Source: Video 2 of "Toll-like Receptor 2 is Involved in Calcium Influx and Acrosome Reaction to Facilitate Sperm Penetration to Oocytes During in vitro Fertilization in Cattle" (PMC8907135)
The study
The authors treat frozen-thawed bull sperm with a blocker or an activator of Toll-like receptor 2 (TLR2), an innate immune receptor present on sperm, and test sperm-oocyte interaction in vitro, motility, acrosome reaction and intracellular calcium.

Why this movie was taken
It is the antagonist condition of the single-cell calcium imaging. Swim-up sperm were treated with 100 µM CU-CPT22 (TLR2 antagonist) for 30 min, washed, and loaded with Fluo-4 AM (green, brighter when intracellular calcium is higher). The calcium ionophore A23187 (1 µM) was added after the first five readings. Single-panel fluorescence microscopy, probably ×200 as in the matching figure; no scale bar is visible. Five readings 1 min apart, then one every 5 min, for 1 h in total; the printed clock (h:min:s) runs from 00:00:00 to 01:00:00. Sperm heads were the measured regions. Separate movies show the solvent control (0.1% DMSO) and the TLR2 agonist.

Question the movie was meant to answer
How does Fluo-4 fluorescence in individual antagonist-treated sperm behave over the hour, before and after ionophore addition?

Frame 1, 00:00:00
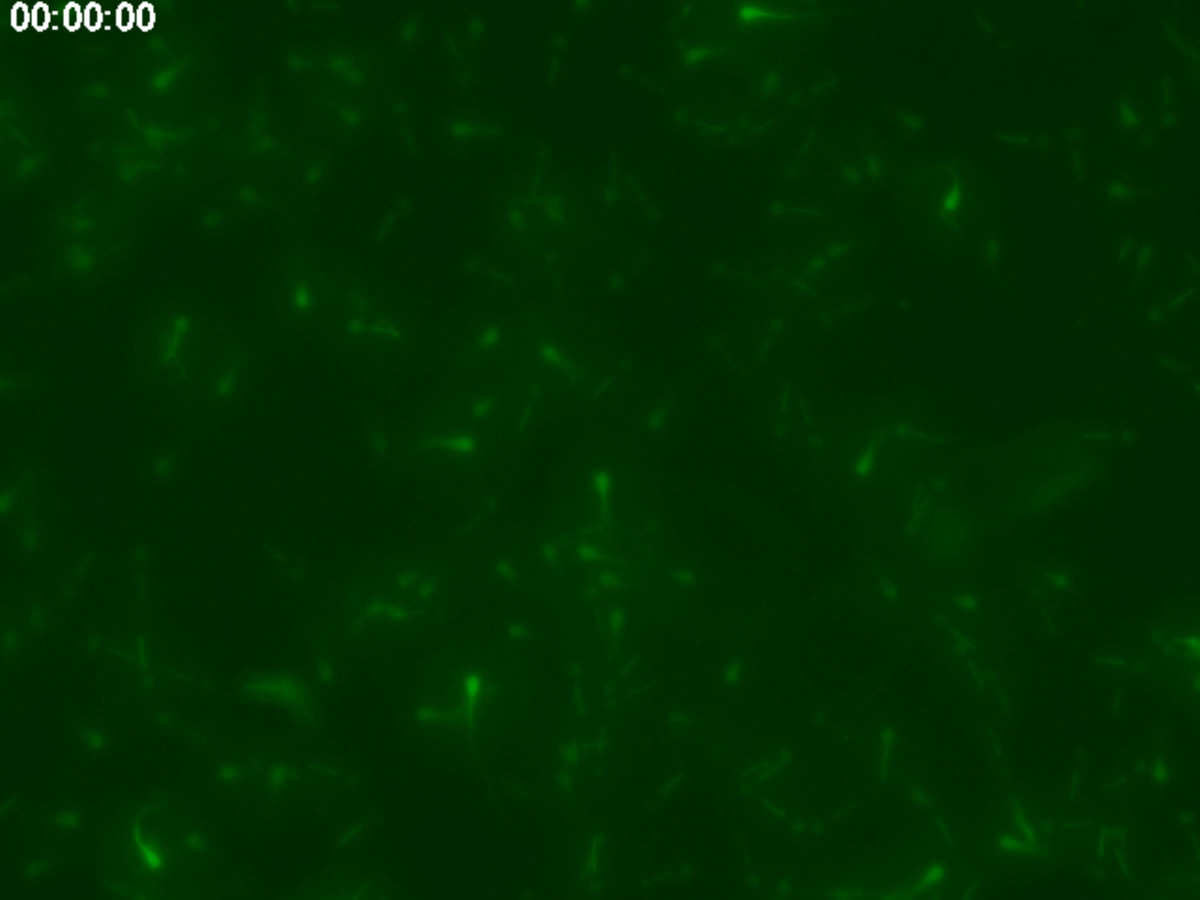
Bull sperm sit here at the pre-ionophore baseline, most with low Fluo-4 signal and a minority distinctly brighter. Each cell is a flattened head, with condensed nucleus and acrosome, joined to a mitochondria-packed midpiece and a long flagellum. Sperm are essentially transcriptionally and translationally silent, so they rely on signals such as calcium. From other work, calcium enters largely through CatSper channels in the flagellum, is stored near the neck and in the acrosome, and is pumped out by plasma-membrane ATPases; rises drive hyperactivation and acrosomal exocytosis.

These cells have had TLR2 blocked. A23187 will later carry calcium across membranes without needing a receptor, so the movie asks how resting calcium behaves under blockade and whether the cells can still load calcium when entry is forced.

In the close-up, a few heads glow along with their tapering midpieces, many heads are faint ovals, and some sperm show mainly a thin rod, probably the midpiece, beside a barely visible head. The bright cells may hold more calcium, perhaps from freeze-thaw damage or capacitation-like changes, but Fluo-4 is not ratiometric, so uneven dye loading, dye leakage from damaged cells or focus could also explain the spread. One time point cannot reveal an antagonist effect; each head's later change matters more.

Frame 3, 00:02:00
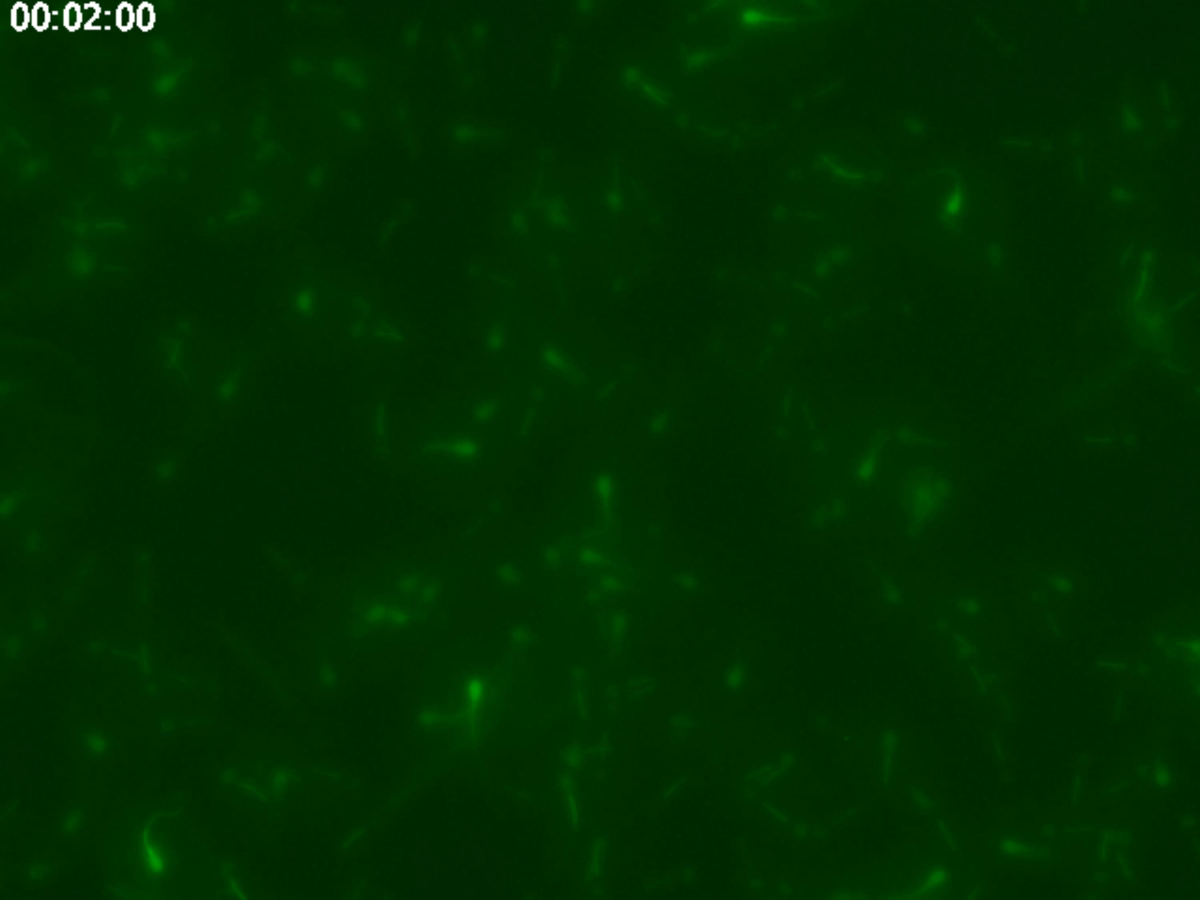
The antagonist-treated sperm hold resting calcium nearly steady: attached heads keep their brightness ranking over these two minutes, and the only shared change is a fade of about 15%. Influx, extrusion and stores are therefore probably close to balance, with no shared calcium rise before ionophore. So uniform a fade is more likely slight bleaching or defocus than calcium extrusion, though falling calcium cannot be excluded. The persistent ranking suggests that the differences between cells are stable, whether in calcium, dye load or membrane damage, rather than brief calcium spikes.

What changes most is which cells are present. Some sperm remain motile, since a few heads with midpieces appear where none lay before, one of a crossed pair leaves its neighbour behind, and diffuse streaks come and go, probably from cells swimming through or above the focal plane. The hazy patches gaining signal beside attached cells fit such arrivals better than calcium entry. One attached sperm dims more than the rest, perhaps through dye leakage, a focus change or a departing overlapping cell.

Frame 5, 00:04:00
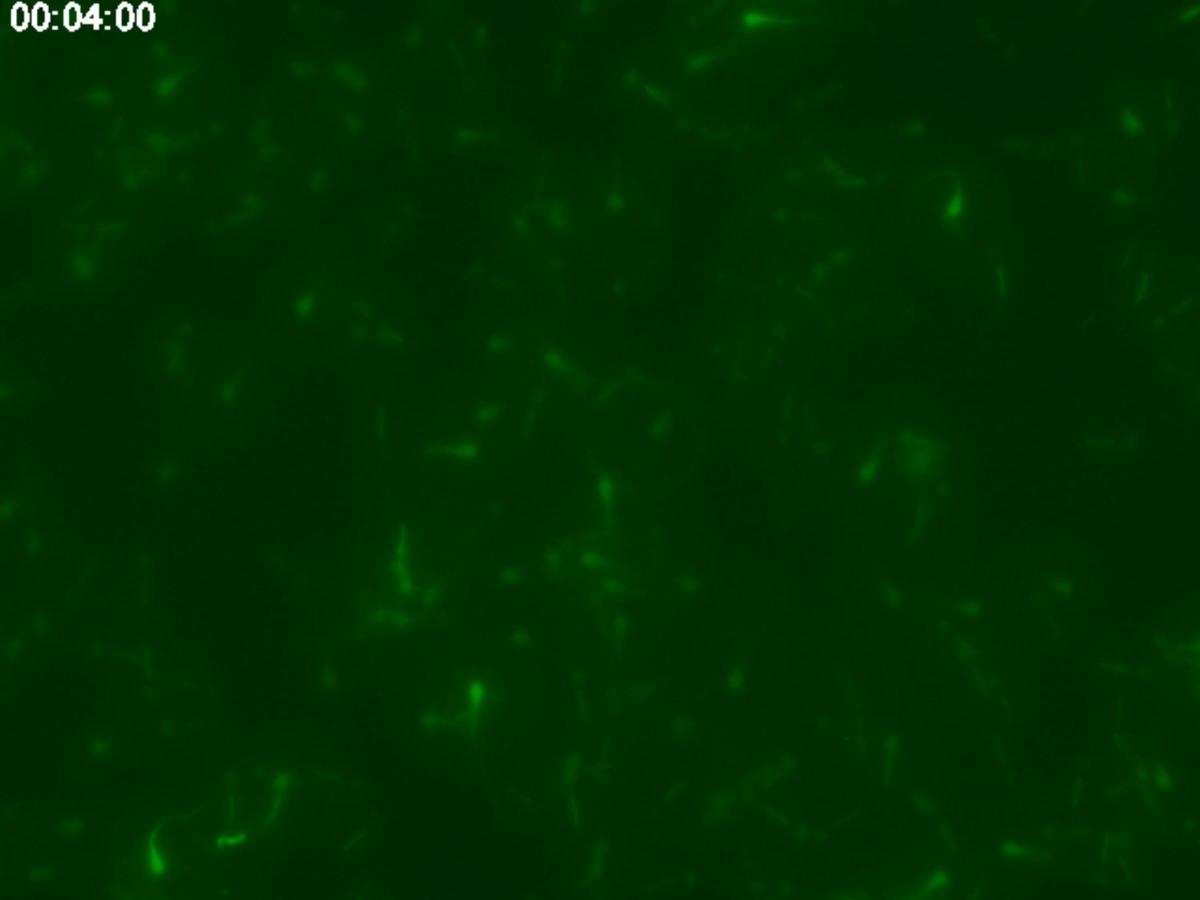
The antagonist-treated sperm finish their pre-ionophore baseline at steady state: attached heads change by only about 1% from minute 2 to 4, and the dim majority shows no shared rise. This is the fifth reading, so each head's later ionophore response can be compared with a flat baseline.

Motile cells account for most of the change. The hazy patch beside a bright head lifts within a minute to reveal a faint, unaltered sperm, and haze then settles nearby again. This supports the earlier view that such patches are cells passing out of focus, not calcium entry. Near the cluster left of centre, a rod-like sperm appears and then lies turned by roughly a quarter circle, probably pivoting on a stuck head while its flagellum beats, although replacement by another cell is possible. So some sperm probably still power flagellar beating after TLR2 blockade; how many cannot be judged at one-minute sampling.

Faint rings appear in different places at the two later readings. They are probably defocused cells above the layer: the clearest is thin, closed and some six head lengths across, a longer path than the short smears that swimmers leave.

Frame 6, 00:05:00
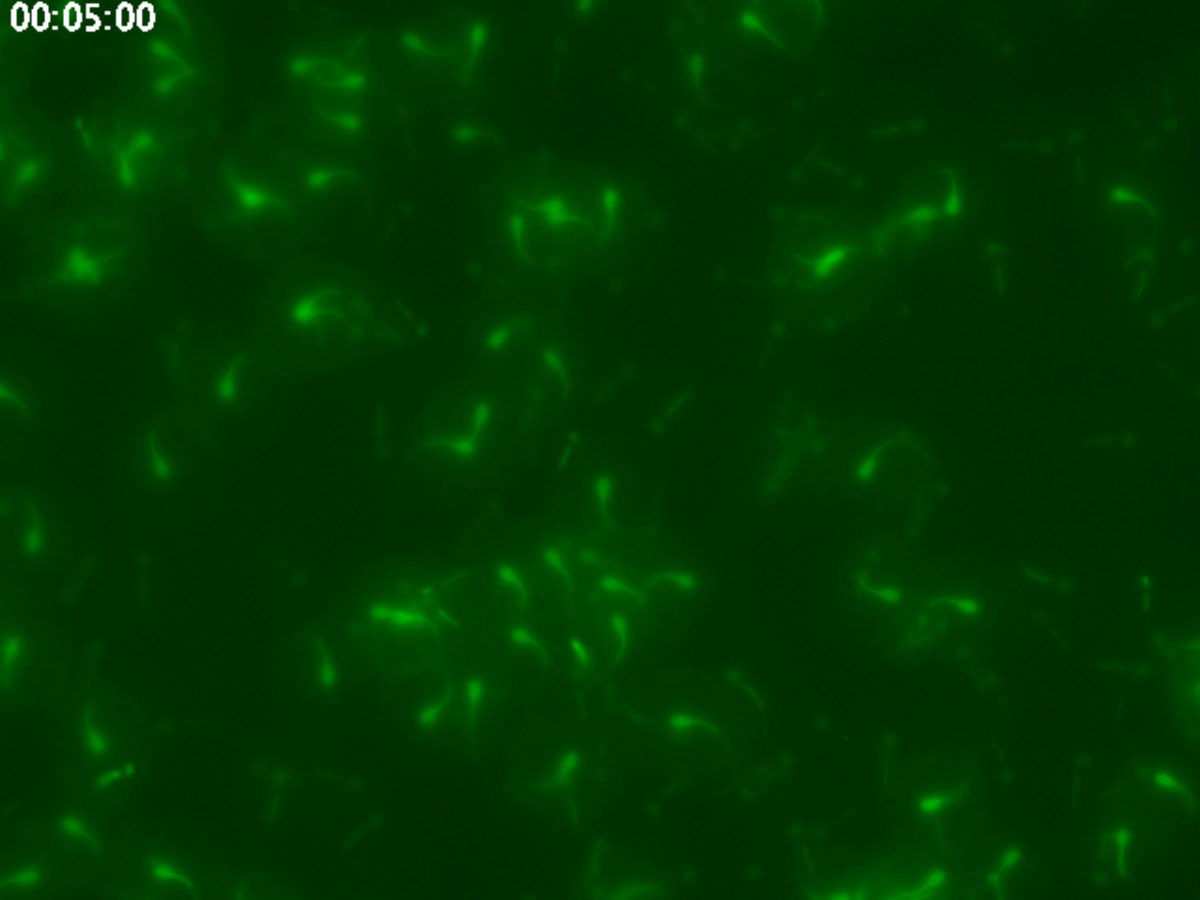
A large share of the antagonist-treated sperm now load calcium together: attached heads that were faint ovals at the last baseline reading have brightened about threefold within a minute, and their midpieces show as tapering, often curved tails. Most of these heads lie where a sperm already lay, so resident cells have loaded, not just newcomers. This is the first reading after A23187 was due, and the timing fits the ionophore carrying calcium across membranes faster than the ATPases can expel it. TLR2 blockade therefore does not prevent forced loading in these cells, though only the solvent control can show whether it alters its size.

The response is split. Several already bright heads change little, so the spread among loaded cells narrows, while roughly half of the sperm resolved at baseline stay faint, many as thin rods beside dim round heads, perhaps because damaged membranes lost dye or calcium control. The responding heads must have held usable dye, so their dimness before probably reflected low calcium.

Midpiece bending may be a calcium effect on the axoneme, as high calcium makes flagellar beating asymmetric in other work (PMC10061002). Sharper outlines could also reflect slowed beating or a focus shift on addition, but focus alone would not spare the rods so selectively. The brightest baseline sperm has swung round or left, since a sperm in a different pose now lies there.

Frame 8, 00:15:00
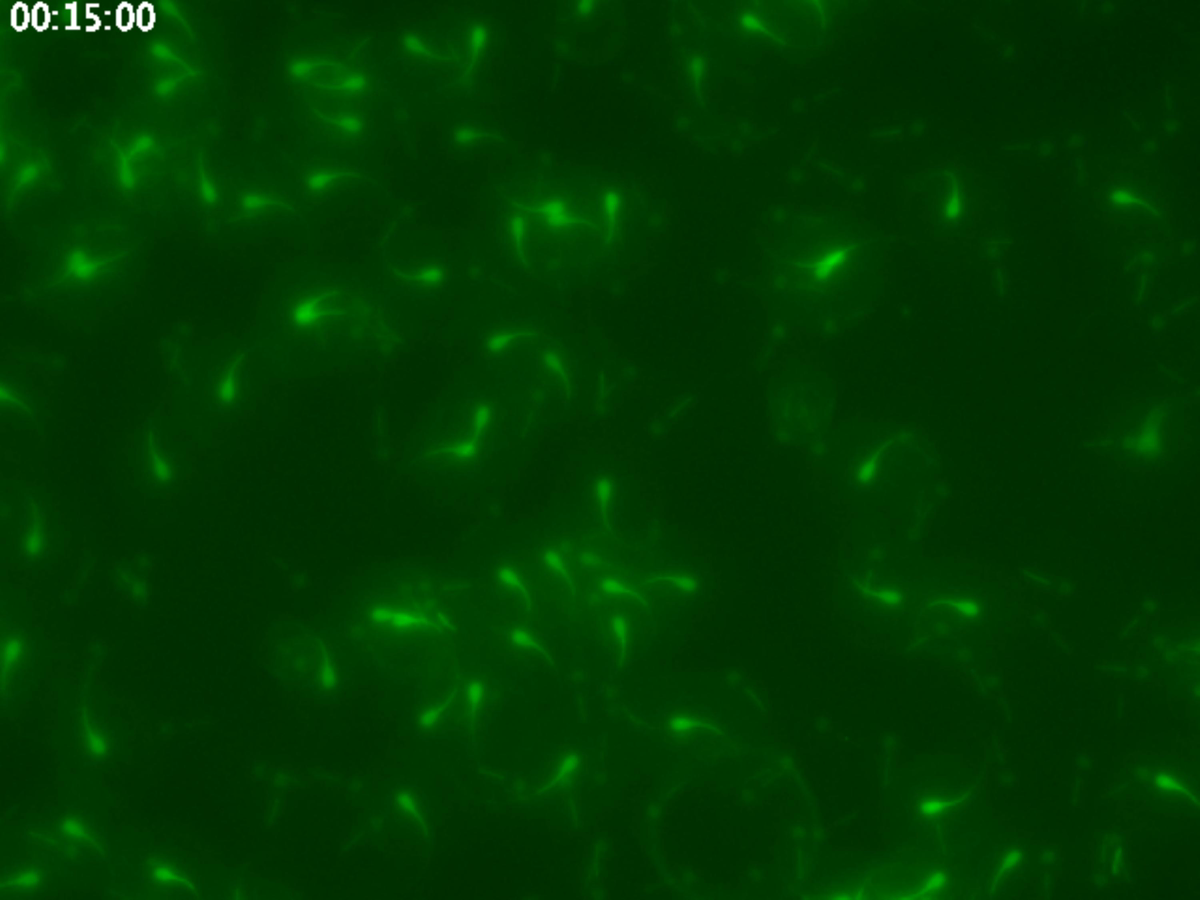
The antagonist-treated sperm keep adding to their calcium signal: nearly all responding heads and midpieces brighten a little further from minute 5 through minute 15, by about 14% at the head, with no decay. The jump at minute 5 was therefore the largest single step rather than the whole response. A23187 influx probably still exceeds extrusion slightly, and Fluo-4 is not yet fully saturated. The faint heads and rods change much less, so a rise in illumination is an unlikely cause, although slightly sharper focus contributes. Retained dye also argues that most of the responding membranes remain intact.

A few cells go the other way. Several compact, rod-like sperm fade or vanish, and one bright sperm near the lower right edge loses its head signal by minute 10, leaving a thin rod where its midpiece lay. Calcium overload may have ruptured its membrane and released the dye, which would turn a loaded cell into the rod-like form seen elsewhere; detachment or replacement is possible.

One apparently very bright head separates into two ordinary sperm, so overlap inflated its signal. New sperm settle with tails resolved. A large faint ring at minute 15 is probably another defocused cell.

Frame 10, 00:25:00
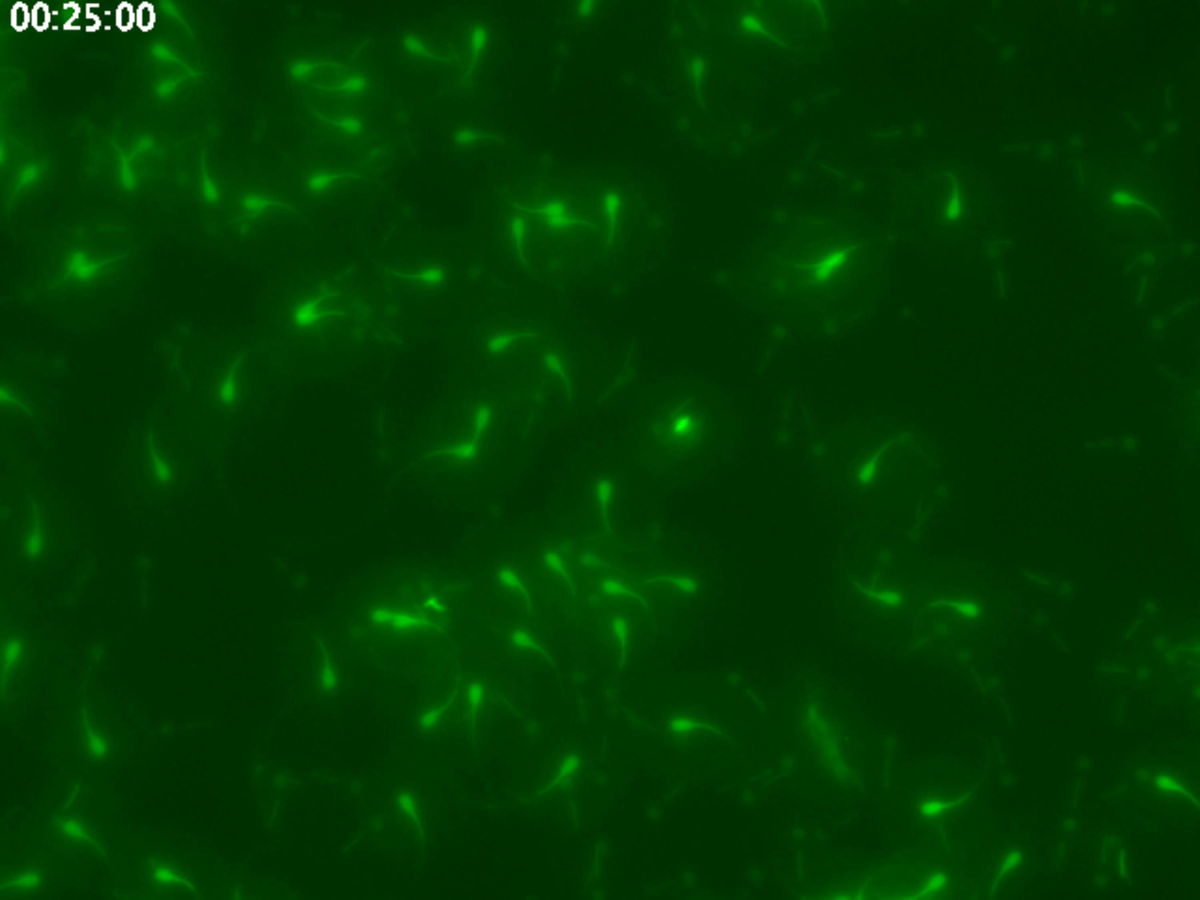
The antagonist-treated sperm continue to gain calcium signal slowly: across another ten minutes nearly all responding heads brighten by about 10%, with no decay. Some 20 minutes after A23187, influx through the ionophore probably still slightly outpaces the pumps, although gradual exposure of more dye to calcium could add to the climb. The continuing rise also argues against widespread membrane rupture in these cells, which should release the dye. One head in the upper-left cluster dims between minutes 20 and 25, possibly by leakage, departure or tilting.

The compact, very bright spot above the central cluster lies where no resolved sperm was seen at minute 20, so it is probably an arriving sperm standing upright or on edge, which concentrates its fluorescence, rather than a resident cell's calcium surge. A ragged streak below and to one side of the cluster is probably a cell smeared by movement or defocus during exposure. Thus free cells still reach this layer, but these readings do not show whether they swim or drift.

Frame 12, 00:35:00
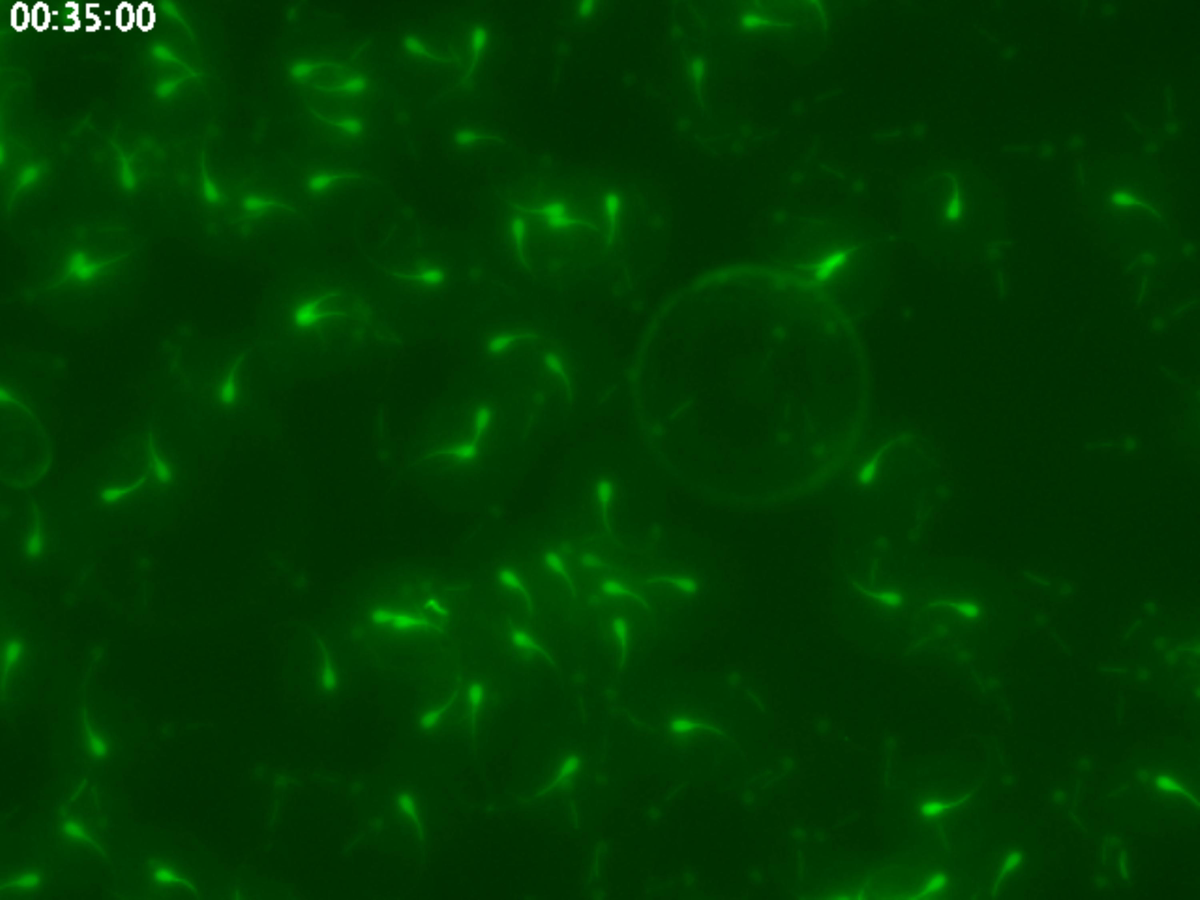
The antagonist-treated sperm are still climbing, but more slowly, 30 minutes after A23187: responding heads gain only about 5% from minute 25 to 35, with no decay, while the faint heads and rods stay flat. Influx and pumping are probably approaching balance, or the dye is nearing saturation.

The compact bright sperm is gone by minute 30, which supports a passing cell rather than a resident's calcium surge. A broad, bright sperm appears beside the central pair at minute 30 and leaves by 35, while another lies settled next to an attached neighbour on the left. One attached sperm near the top swings its midpiece but keeps its head in place, so it may still be beating or passively pivoting.

A large, nearly perfect ring at minute 35 is probably a defocused cell or droplet: it closes completely, about nine head lengths across, yet its rim is thinner than a sperm head, which a head smeared by circling would not give. The small loop at the left edge may be a curled flagellum or another defocused object.

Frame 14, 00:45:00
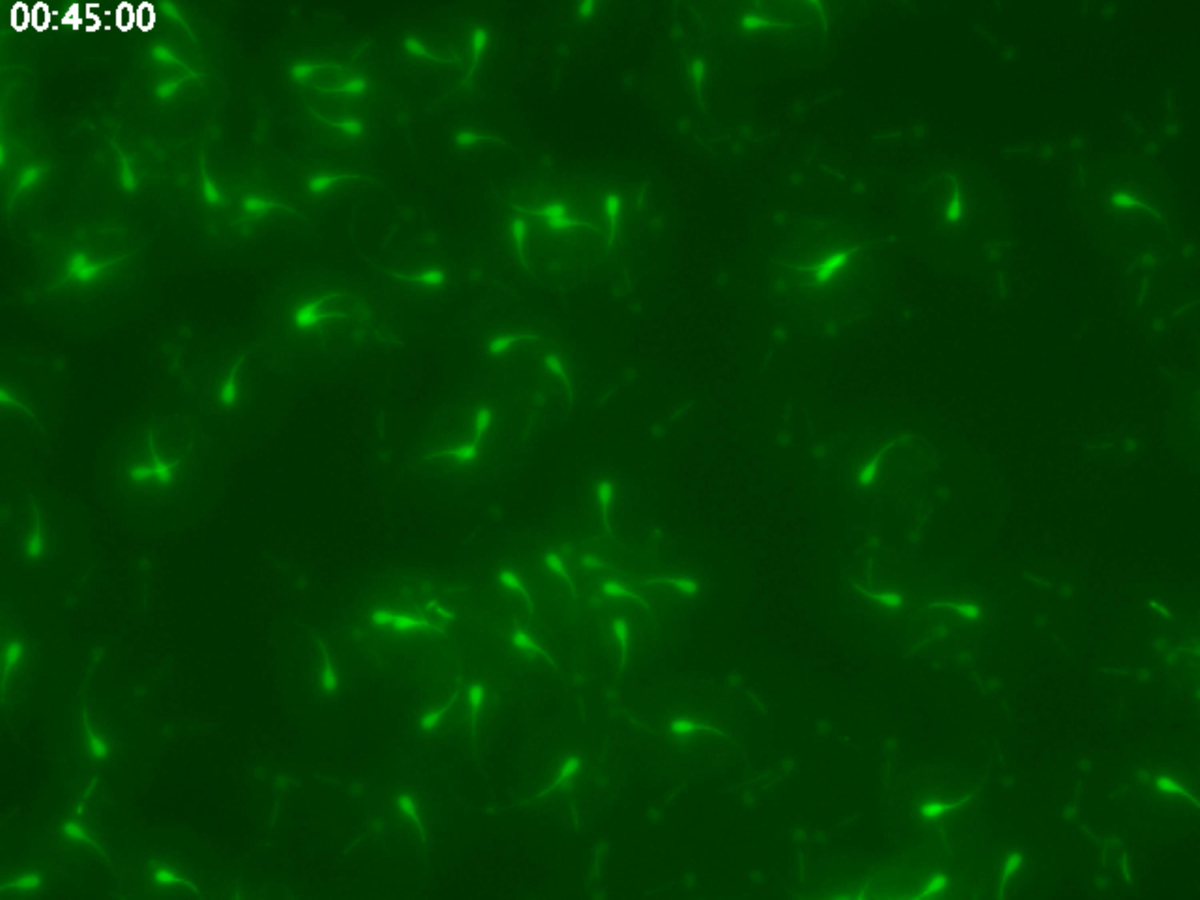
The antagonist-treated sperm hold the calcium load 40 minutes after A23187 and still add to it: nearly every responding head gains signal from minute 35 to 45, by about 9%, with no decay. The faint cells barely change, so most of this gain belongs to the loaded cells. The pumps have still not restored resting calcium, and the responding membranes still retain their dye.

The large ring is gone by minute 40, when several smaller rings appear, at least two around a bright, sperm-like core, and all are gone by 45. That pattern favours free sperm drifting or swimming at different heights above the attached layer, as with the earlier rings. The loop at the left edge also disappears while the adjoining midpiece stays put, making a curled flagellum less likely.

In the left-hand pair, one sperm moves across its neighbour by minute 40 and remains there at 45. Residual beating or passive displacement could explain this; the brighter crossing is probably overlap, not extra calcium.

